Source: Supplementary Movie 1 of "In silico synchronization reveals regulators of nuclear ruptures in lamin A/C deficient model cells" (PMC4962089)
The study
The authors develop live imaging and automated tracking to measure how well the nuclear envelope keeps nuclear and cytoplasmic contents apart in cultured cells lacking A-type lamins.

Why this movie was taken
It illustrates the two-marker method in Lmna knockout mouse embryonic fibroblasts (MEF-LKO), with no drug treatment mentioned. Three grayscale panels show the same field. Left (H2B): H2B-GFP, a histone firmly bound to chromatin, used as the nuclear reference. Middle (NLS): mCherry-NLS, a fluorescent protein carrying a nuclear localization signal, which reports nuclear-cytoplasmic compartmentalization. Right (DEV): the temporal derivative of the H2B/NLS signal ratio, i.e. how that ratio changes over time. Spinning disk confocal, single optical section, 20x lens; the methods give one recording every 2-3 min. The printed clock, read as minutes, runs from 0' to 438'. No scale bar is visible.

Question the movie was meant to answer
Does the distribution of the NLS marker relative to the H2B reference change over time in these cells, and if so, when and how does this appear in the derivative panel?

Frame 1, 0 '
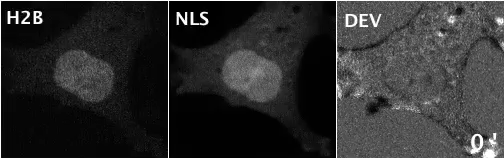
This embryonic fibroblast has to keep its nuclear contents apart from its cytoplasm without A-type lamins, the part of the lamina that normally helps stiffen and support the nuclear envelope. Importins recognise the NLS on mCherry and carry it through nuclear pores, with the Ran gradient driving its release inside. mCherry-NLS therefore stays concentrated in the nucleus only while import outpaces leakage and the envelope is sealed. H2B-GFP is held on chromatin, so it should stay put if the envelope opens, and it also corrects for nuclear movement and focus drift. A rupture would let NLS spill out, raising the H2B/NLS ratio in the nucleus and lowering it in the cytoplasm; resealing and re-import should reverse both.

At the start, the nucleus is compartmentalized. NLS fills the same smooth, slightly indented oval as H2B, well above the surrounding cytoplasm, where a weaker NLS signal probably reflects newly made protein and some steady leakage. In the derivative panel the nucleus barely stands out from the cytoplasm, so the ratio is close to steady in both compartments. The strongest derivative signals lie along the cell's margins and at small cytoplasmic spots, probably where edges and vesicles move between recordings, rather than where NLS crosses the envelope.

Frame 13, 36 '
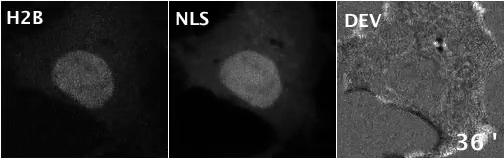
The envelope keeps its barrier through this interval: NLS still fills the H2B outline well above the cytoplasm, and the nuclear interior stays near neutral in the derivative panel at each stage, with no matched, opposite change in the cytoplasm. NLS dims somewhat in the nucleus, but H2B dims too and the cytoplasm does not brighten, so bleaching or a small change in focus or nuclear thickness explains it better than leakage.

The cell itself is remodelling. It spreads into the concave gaps on two sides, and the nucleus loses its indentation and becomes a smoother, tilted oval, probably as actomyosin and adhesion forces redistribute around a nucleus softened by lamin loss. Deformation alone has not breached it. The dark derivative bands line these spreading margins, as expected when NLS-containing cytoplasm enters empty space and lowers the local ratio; the brief bright band on the lower margin probably marks local retraction.

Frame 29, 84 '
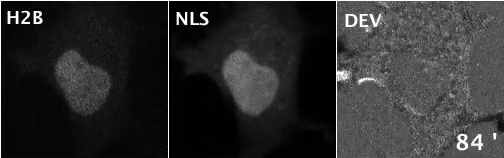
The envelope springs a small, brief leak at 39', then holds while the fibroblast draws in and squeezes its nucleus. In that single recording the derivative turns brighter across the whole nuclear interior and darker in the cytoplasm. NLS loses about 14% of its nuclear signal, with H2B dipping only half as much. NLS still stands well above the cytoplasm, so most of it stays inside. The nuclear interior turns slightly dark at 42-45' and the NLS excess is back by about 51', as expected if a small breach closed quickly and import refilled the loss. A focus shift might add to the dip, but should not move the two compartments in opposite directions.

The cell then narrows as both flanks withdraw in repeated pulses, leaving bright derivative bands along the withdrawing edges; a dark band beneath the cell late on marks a new thin protrusion.

The nucleus holds its oval until about 51', flattens by 60' and is clearly notched by 69'. The notch, facing the bulk of the cytoplasm, deepens into a two-lobed shape, probably under actomyosin contraction, with perinuclear cytoskeleton or a centrosome-Golgi cluster pressing on the soft envelope; neither is labelled. The leak came while the nucleus was still a smooth oval, and during the stronger bending the NLS excess goes on rising, so bending here causes no detectable rupture.

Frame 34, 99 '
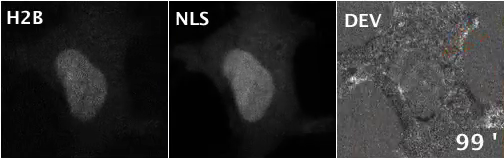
The nucleus is relaxing out of its two-lobed shape, and its envelope still holds. The notch facing the bulk of the cytoplasm becomes shallower from about 90', and by 99' the nucleus is a longer, narrower oval with its lower end pushed further into the cell body. Such quick reshaping fits a compliant, lamin-deficient nucleus following a shifting balance of cytoskeletal forces, although that balance is not labelled here.

H2B and NLS change shape together, and NLS neither drains from the nucleus nor brightens the cytoplasm. A dark crescent at the advancing lower nuclear tip from 93', with bright flank segments at 96' and 99', therefore most likely records the nuclear border moving between recordings. A leak should instead shift the ratio throughout the nucleus, whose interior stays near neutral.

The cell keeps remodelling: one flank withdraws most strongly around 90', then the lower margins beside the nucleus re-advance, while the thin side protrusion extends and partly retracts by 99'.

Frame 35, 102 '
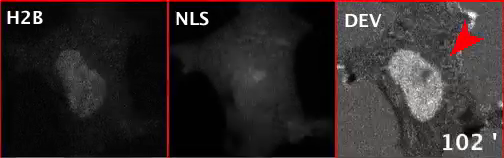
The nuclear envelope has ruptured within this single 3-minute interval. NLS drains from almost the whole nucleus, losing about 40% of its signal there, while the cytoplasm brightens out to the cell margins and the side protrusion. The NLS total over the cell hardly changes, so the protein is redistributed rather than lost. H2B keeps a clear nuclear outline, so chromatin stays in place while soluble protein escapes. The derivative shows the matched opposite change expected of a leak: the nuclear interior turns bright throughout and the cytoplasm dark.

Protein as small as mCherry-NLS can probably equilibrate through a breach within seconds to minutes, overwhelming import. One NLS patch persists inside the nucleus and stays near neutral in the derivative. It may be a nucleolus, where basic NLS sequences can bind RNA or protein, but it also lies beside a fresh indentation in the nuclear border, so its identity is open.

The nucleus looks slightly smaller and indented. H2B dims too, but its panel also carries a faint copy of the NLS signal (cytoplasm included), so much of that dimming probably follows the NLS loss. Rupture came after the deepest notch had relaxed, so accumulated strain or a local weak spot may matter more than peak bending. The breach itself is not resolved.

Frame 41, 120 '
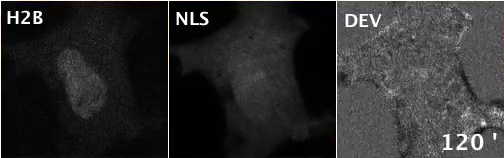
The nucleus remains decompartmentalized, but the rapid leak is over. At 120' NLS is spread almost evenly through the cell, with at most a faint excess over the nucleus, while H2B still marks a clear nuclear outline, wider at its lower end. No recording between 102' and 120' is shown, and the cell and nucleus have moved only about as far as in one usual interval, so the true gap may be shorter than the clock says.

The nuclear border has vanished from the derivative panel, so the ratio has stopped changing strongly in either compartment. That neutrality does not mean the envelope has resealed: mixing may be nearly complete, or weak import may be balanced by continuing leakage. Clear net re-import should darken the nuclear interior and brighten the cytoplasm, and neither is visible.

The NLS patch left behind at 102' has faded but is still above the rest of the nucleus, and a small bright area lies at its site in the derivative. This bound or trapped pool is therefore releasing its protein more slowly than the freely diffusing pool.

The fibroblast keeps its spread shape, and a dark derivative band along the flank beside the nucleus fits a local advance of the cell edge.

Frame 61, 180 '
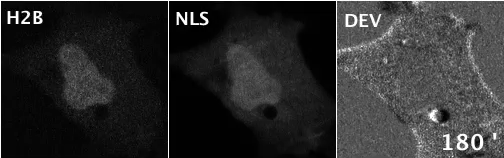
The nucleus is recovering its compartmentalization, though not smoothly. A faint NLS excess over the H2B outline at 129-132' fades again by 138-141', as the nuclear interior brightens slightly in the derivative; the breach may have reopened or not yet sealed, although nuclear flattening could contribute. The excess then returns, becomes distinct by about 150-159' and grows to 180' above a dimmer cytoplasm. Importins are refilling the nucleus, which implies that the envelope has resealed, or narrowed its breach enough for import to outpace leakage. Loss took one recording but recovery takes tens of minutes, so the nuclear derivative looks near neutral in any one recording, darkening only faintly on average. In other cells, BAF, LEM2 and ESCRT-III help close ruptures [PMC11123513]; none is labelled here.

NLS recovers even as the nucleus pinches into two lobes joined by a neck, most marked at 159', which then widens.

Ruffles bright in NLS appear at the lower cell margin at 132' and 159', and one recording after the second an NLS-excluding vacuole is present there, at 162'; it is probably a macropinosome. It travels inward, with bright leading and dark trailing derivative halves recording displacement, and by 180' it abuts a notch in the soft nucleus. Bright flanks mark the cell edge retracting.

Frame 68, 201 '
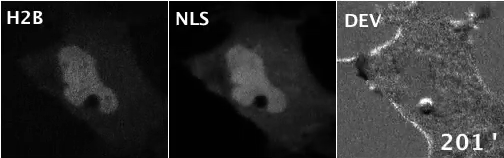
The nucleus keeps refilling with NLS even as the vacuole bends it sharply, so its repaired barrier is tolerating strong local deformation. Nuclear NLS rises by about a third between 180' and 201' while the cytoplasm hardly changes. H2B brightens less, and partly because its panel carries a faint copy of the NLS signal, so the growing nuclear-cytoplasmic contrast mainly reflects continued import. The nuclear derivative stays near neutral, with no rupture-like reversal.

The vacuole first slides along the lower nuclear margin, then from about 195' pushes into the notch, its bright derivative half turning to face the nucleus. By 201' two nuclear lobes nearly surround it. It excludes both H2B and NLS, so chromatin is displaced rather than mixed with its contents; most likely it sits in an envelope pocket, outside the nucleoplasm. Inward, dynein-driven transport could push it, or the retracting flank beside it could squeeze it against the nucleus; neither force is labelled.

The flanks keep withdrawing, while small protrusions advance near the side tip at 198' and 201'.

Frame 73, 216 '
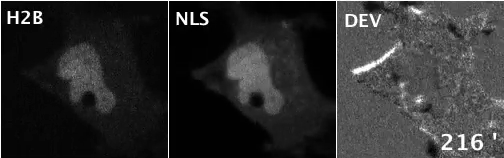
The nucleus completes its recovery while changing shape again. NLS keeps rising from 201' to 216', when its excess over the cytoplasm is back to the level held before the rupture at 102'. The nuclear derivative stays near neutral, so import still outpaces any leakage.

The vacuole's inward movement stalls: its derivative signal shrinks at 204' and nearly vanishes by 207'. It stays lodged between the two lobes, then shifts slightly with the nucleus at 213-216', suggesting that it is trapped against the envelope.

From about 210' the upper nucleus broadens, and by 216' it bulges toward the side protrusion, with a new notch beneath. A dark derivative rim there at 213' fits an advancing nuclear border. H2B fills the bulge along with NLS, arguing against a chromatin-poor hernia of weakened envelope. Meanwhile the adjoining upper flank withdraws, most strongly at 210' and 216', so contraction there probably redistributes force on the soft nucleus. Small NLS-bright ruffles also rise and subside at the upper margin around 210'.

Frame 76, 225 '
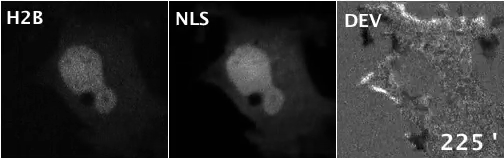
The nucleus keeps its barrier while its large lobe rounds up and its second lobe becomes more distinct. By 219' the bulge's notch has largely smoothed away, and the nuclear arm flanking the vacuole shortens, merging into the main body by 222'. At 225' a round main lobe joins a small round one through a narrower neck, with the vacuole now in the open angle between them rather than nearly enclosed. It was therefore less firmly trapped than I suggested; the nucleus reshaped around a nearly stationary vacuole. Relaxing lateral tension, or nuclear pressure acting on a soft envelope, could produce this rounding; neither is measured.

NLS fills both lobes with H2B, well above the cytoplasm, and their derivative stays near neutral, so the neck has not caused a detectable leak.

The side protrusion keeps shortening from its tip, with bright retracting edges. Dark bands beside the upper nucleus and at the lower margin fit cytoplasm advancing there, while the upper margin withdraws by 225'.

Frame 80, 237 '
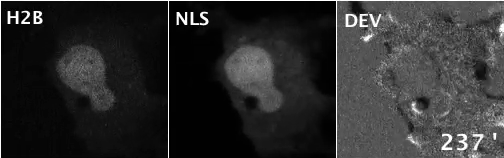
The nucleus stays compartmentalized while its two lobes begin to merge again. NLS fills both lobes with H2B, well above the cytoplasm, and the nuclear interior remains neutral in the derivative, so import still outpaces any leakage. The neck is still narrow at 228' but broadens by 234-237', and the main lobe widens slightly; a dark rim on its cytoplasm-facing side at 234' fits that border advancing. Nuclear pressure or easing external force on the soft envelope could drive this, though neither is measured.

The vacuole shifts from the cleft toward the nearby cell flank, most clearly at 237', when its bright leading half faces outward. Its inward trip has therefore reversed, perhaps because the filling neck pushes it out or because it moves with surrounding cytoplasm.

The side protrusion finishes collapsing, its retracting tip brightest at 228', leaving that flank close against the nucleus. On the opposite side, dark derivative patches from 231' to 237' mark cytoplasm spreading into the gap, so the cell redistributes its spread area without a detectable rupture.

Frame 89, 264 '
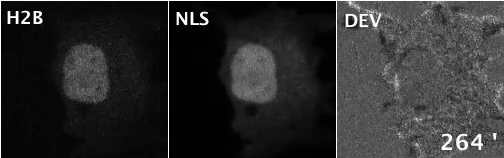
The nucleus absorbs its second lobe and becomes a single compact body without losing its barrier. The neck is still distinct at 240', but it has widened into a pear shape by 246' and is gone by about 252-255'. By 264' the nucleus is a smooth, upright, rounded rectangle. H2B and NLS follow this reshaping together, with NLS well above the cytoplasm and the nuclear interior near neutral in the derivative. The two-lobed shape was therefore a reversible deformation of one nucleus, probably relaxing as external squeezing eased; nuclear pressure or envelope tension could also help.

The vacuole stays just beneath the nucleus, so the outward trip I described at 237' was brief. It looks smaller by 264', perhaps through fluid loss, or because it is leaving the optical section.

The flank beside the nucleus withdraws, with bright derivative edges, while dark crescents from 246' to 255' mark cytoplasm advancing lower on that side. On the opposite side, retraction reopens concave gaps around 252-255'.

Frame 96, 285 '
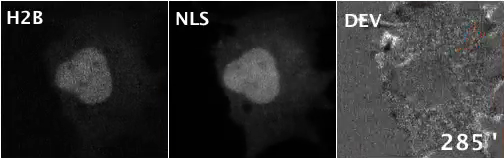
The nucleus gives up its compact shape and pushes a new lobe toward the nearby cell flank, yet its barrier holds. It tapers to an oval by 270' and becomes triangular by 276', with one corner pointing at the flank. The corner then rounds up, and a shallow notch defines it as a lobe by 285'. H2B fills the lobe along with NLS, so this again looks like whole-nucleus deformation rather than a chromatin-poor hernia. NLS stays well above the cytoplasm and the nuclear interior remains neutral; bright derivative arcs along the upper shoulder fit the border withdrawing there as the notch forms.

The adjacent flank first advances, with dark derivative patches at 276-279', while its lower part withdraws at 279'. Bright patches at 282-285' mark retraction higher up. Uneven actomyosin pull or squeezing probably reshapes the soft envelope, though neither is labelled.

The vacuole persists below the new lobe and goes on getting smaller in this section, losing roughly another third of its area, through fluid loss or drift out of focus.

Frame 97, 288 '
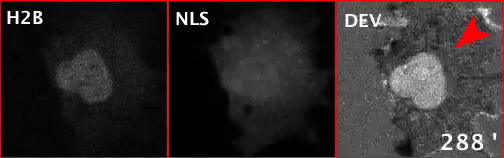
The nuclear envelope has ruptured a second time, about three hours after the first, and again within one 3-minute interval. NLS drains from both lobes and brightens the cytoplasm out to the cell margins, leaving only a faint nuclear excess, while H2B still outlines the notched nucleus. The derivative repeats the rupture signature: the nuclear interior turns bright throughout and the cytoplasm dark. Unlike at 102', no nuclear patch clearly retains NLS.

The recovered barrier was therefore functional but not permanently secure. This breach follows closely on the new lobe's formation, so local strain at its tip or notch may have triggered it, although earlier, comparable bends were tolerated. Repair could also have left a weak spot; the breach site is not resolved.

H2B dims again, as at 102', and again in step with the NLS loss, as expected because its panel carries a faint copy of the NLS signal; a real change in nuclear pressure or thickness is not needed to explain it. The vacuole still excludes NLS, so its membrane remains a barrier to the released protein.

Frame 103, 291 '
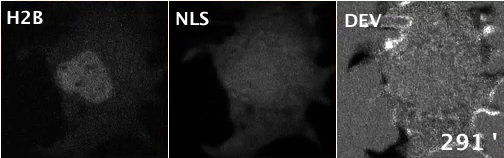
The second leak has run to near-completion: mCherry-NLS is now spread almost evenly through nucleus and cytoplasm, and the faint nuclear excess left at 288' has all but gone. H2B still outlines the nucleus, so chromatin stays in place. The nuclear border has vanished from the derivative, as expected once the ratio stops changing strongly. Most of the exchange therefore fits within about two recordings. As after the first rupture, this neutrality does not show resealing, because mixing could be complete while the breach stays open; no re-import is visible yet.

The nucleus remains notched and lobed, so losing the barrier has not at once relaxed its shape.

The fibroblast keeps moving despite lost compartmentalization. A thin, curved protrusion extends from the flank above the lobe while the adjacent margin retracts, and the lower flank on that side spreads as the opposite lower margin withdraws. The vacuole is less distinct, perhaps shrinking or leaving the optical section.

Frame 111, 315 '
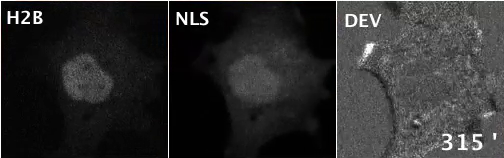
The nucleus is repairing its second rupture: importins are refilling it with NLS, so the envelope has resealed, or narrowed its breach enough for import to outpace leakage. NLS stays almost even through about 303', shows a modest excess over the H2B outline at 306', and fills a distinct nucleus by 312-315'. This takes about 25 minutes, quicker than after the first rupture, when the early excess was lost again around 138-141'; here the return is steady, perhaps because the breach was smaller or closed sooner. The nuclear derivative darkens at most slightly, again because re-import is slow per recording.

Before NLS visibly returns, the nucleus loses its lobe, becomes a compact oval by 300', and shrinks: by 306' its outline encloses about 15% less area than just after the rupture, with H2B brighter. Escape of soluble protein could lower the swelling pressure inside, or the nucleus may round up and thicken; either could ease envelope strain and help closure. Slight angularity returns by 315' without halting recovery.

The vacuole had not disappeared as I suspected at 291': NLS-excluding spots, two at 300-303', persist below the nucleus. Cytoplasm fills in around the curved protrusion by about 300', then its tip retracts, while the concave flank beside the nucleus advances at 312-315'.

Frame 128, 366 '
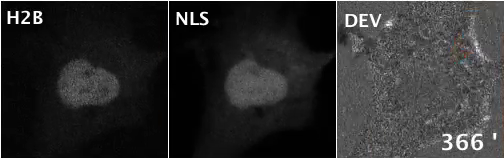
The nucleus completes much of its second recovery: NLS rises steadily above a dimming cytoplasm right up to 366', as importins draw the released protein back in. H2B hardly changes, so focus alone is unlikely to explain the gain. The nucleus also regains the outline area it lost after the rupture, as expected if returning protein helps re-inflate it, though spreading and flattening would do the same. The nuclear derivative stays near neutral throughout, with no rupture-like reversal.

The repaired envelope is already being deformed again. The nucleus rounds into a smooth oval by 324', broadens, tapers toward the bulk of the cytoplasm by 339-348', then develops an upper notch that separates two lobes by 366'. Renewed bending has therefore not reopened it, as after the first repair. Small H2B-poor spots, probably nucleoli, are not matched by gaps in NLS, consistent with the marker entering them.

The vacuole ends up close beneath the nucleus. The concave flank advances until about 333', then slows, while its neighbouring protrusion retracts and partly re-extends. Across the cell, cytoplasm advances at 333-339', then that side retracts at 357-366', suggesting shifting traction around a soft nucleus.

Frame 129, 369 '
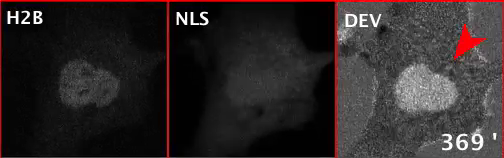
The nuclear envelope has ruptured a third time, again between two consecutive recordings. mCherry-NLS drains from both lobes and brightens the cytoplasm out to the cell margins, leaving only a faint excess over the nucleus, while H2B still outlines the notched, two-lobed shape. The derivative again shows the whole nuclear interior bright against a darkened cytoplasm. That near-uniform signal fits rapid mixing throughout the nucleoplasm, so it does not reveal where the breach lies.

This rupture comes 81 minutes after the second, less than half the interval between the first two. Repair may be leaving the lamin-deficient envelope weaker, although three events cannot establish a trend. As at 288', leakage follows formation of a notched lobe, which suggests local strain, yet similar bends were tolerated earlier.

H2B dims once more in proportion to the NLS loss, again fitting the NLS signal carried over into its panel rather than a loss of chromatin. Its H2B-poor spots, probably nucleoli, do not clearly retain NLS. The vacuole below still excludes NLS.

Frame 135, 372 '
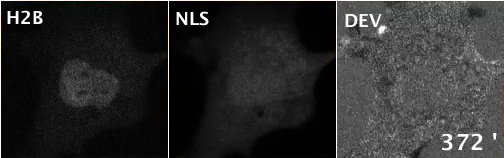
The third leak has largely run its course. mCherry-NLS is now nearly even between nucleus and cytoplasm, with at most a trace of nuclear excess, while H2B still marks the chromatin-filled nucleus. The nuclear outline has vanished from the derivative panel, because the H2B/NLS ratio is no longer changing strongly in either compartment. As after the first two ruptures, most of the exchange fits within about two recordings, as expected for a small soluble protein. The breach may still be open, with little gradient left to drive net loss, and no re-import is visible yet.

The nucleus keeps its two lobes and upper notch, so losing the barrier has not quickly relaxed its shape. External forces probably still bend the soft envelope, although neither force nor pressure is measured.

The vacuole below still excludes NLS but looks smaller, through shrinkage or a shift out of the optical section. The cell margins keep moving locally, with a bright derivative edge along the side protrusion fitting slight retraction there.

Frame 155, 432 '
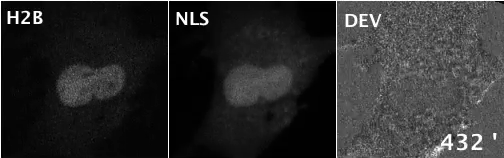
The nucleus recovers from its third rupture: importins refill it with mCherry-NLS, so the envelope has resealed, or narrowed its breach enough for import to outpace leakage. A slight NLS excess over the H2B outline at 381-387' is distinct by 393' and keeps rising to 432' as the cytoplasm dims. Recovery becomes clear about 25 minutes after rupture, much as after the second, so repeated breaches have not visibly slowed repair. The nuclear derivative stays near neutral, again because re-import is slow per recording.

This time the nucleus stays bent throughout, though not in one shape. It tapers at 375-381', its lower margin is indented around 384-390' and then smooths, and the upper notch sharpens. By 420-423' a lower notch is back, and by 432' the nucleus is a longer, two-lobed body with NLS filling both lobes. Shape relaxation is therefore not required for recovery, which weakens the link I suggested at 315'.

The vacuole persists below the nucleus, so it was not steadily shrinking. The lower flank beside it withdraws repeatedly, with bright derivative edges, while small protrusions on the opposite side extend and retract.

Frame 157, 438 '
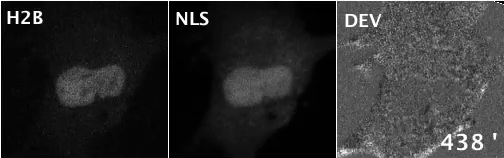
The nucleus ends the movie compartmentalized, about 69 minutes after its third rupture. NLS stays well above the cytoplasm and fills both lobes with H2B, while the nuclear interior remains neutral in the derivative panel, so import still outpaces any leakage. The two-lobed bend persists, with its lower notch looking sharpest at 435', and causes no detectable leak. The vacuole remains just beneath the nucleus.

The fibroblast keeps retracting its lower margin and nearby flank, leaving bright derivative edges. A dark patch at 435' fits a brief local advance beside the nucleus.

Across the recording, this lamin-deficient envelope leaked slightly and briefly at 39', then lost its barrier abruptly and almost completely three times, regaining it over tens of minutes each time. The derivative picks out fast leakage, even the small early one, but barely registers slow re-import, so recovery must be read from NLS itself. Ruptures probably reflect strain on a weakened envelope, but many similar bends did not breach it, and without a lamin-containing control this movie cannot assign the cause.

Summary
This fibroblast keeps mCherry-NLS in its nucleus by importin-driven import through an envelope weakened by loss of A-type lamins, while H2B-GFP stays on chromatin. A small leak at 39' cost the nucleus about 14% of its NLS signal and was made good by about 51'; the barrier then held to 99' despite bending into a two-lobed shape. At 102' the envelope ruptured: NLS spilled into the cytoplasm within one 3-minute interval, while H2B kept its outline. Mixing was nearly complete by the next recording shown, at 120'. Import rebuilt a faint NLS excess at 129-132', lost it by 138-141', then raised it to a distinct level by 150-159' and to its pre-rupture level by about 213-216', implying that the breach had closed or narrowed. The barrier held while a vacuole indented the nucleus and two lobes formed and merged (about 180-264'). Rupture recurred at 288', soon after a new lobe formed, and at 369', with the nucleus notched. NLS was again distinct by 312-315' and 393', and the nucleus ended compartmentalized at 438'. Cytoskeletal force probably drove the bending, but neither force nor breach site was visible.

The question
Yes. NLS redistributes relative to H2B strongly three times, at 102', 288' and 369', and weakly once, at 39'. Each time NLS falls in the nucleus and the H2B/NLS ratio shifts oppositely in the two compartments: the derivative shows a bright nucleus and dark cytoplasm. In the three full ruptures the cytoplasm visibly gains NLS, while total NLS changes by only a few percent. The signature is gone by the next recording shown (42', 120', 291', 372'). Recovery (129-216', 306-366', 381-438') is clear in NLS but darkens the nuclear derivative only faintly, because re-import is slow per recording. Bright or dark cell margins reflect movement. The movie answers clearly for this cell, but cannot show how common ruptures are or that lamin loss causes them.

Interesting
The small event at 39' hit a smooth, oval nucleus and reversed within about 12 minutes. It may be a tiny breach that closed before NLS could drain. Confidence is good that the ratio shifted, moderate that it was a leak, since H2B also dipped a little. Faster imaging with tagged BAF or cGAS would show whether such partial openings precede full rupture.

Bending alone does not predict rupture. The envelope tolerated deep notches and the vacuole's indentation (195-237'), yet failed after the first notch had relaxed (99-102'). Local weak spots or accumulated strain may matter more; confidence is moderate. Myosin inhibition or controlled compression with lamin A rescue could test force. H2B dimming at each rupture is not good evidence for pressure loss, because the H2B panel also carries a faint copy of NLS and falls in proportion to it.

Later cycles differ: the ruptures were 186' and 81' apart, and NLS became distinct after about 50, 25 and 25 minutes, the first recovery having relapsed. The first interval and first recovery may be overstated by about 15 minutes, since the clock jumps from 102' to 120' while the cell moves only one usual step; both orderings survive this. Repair may leave weak envelope while closing sooner, or breaches may vary in size. Confidence is low with three events in one cell. Tracking many cells, with ESCRT-III labelling or depletion, would test this.

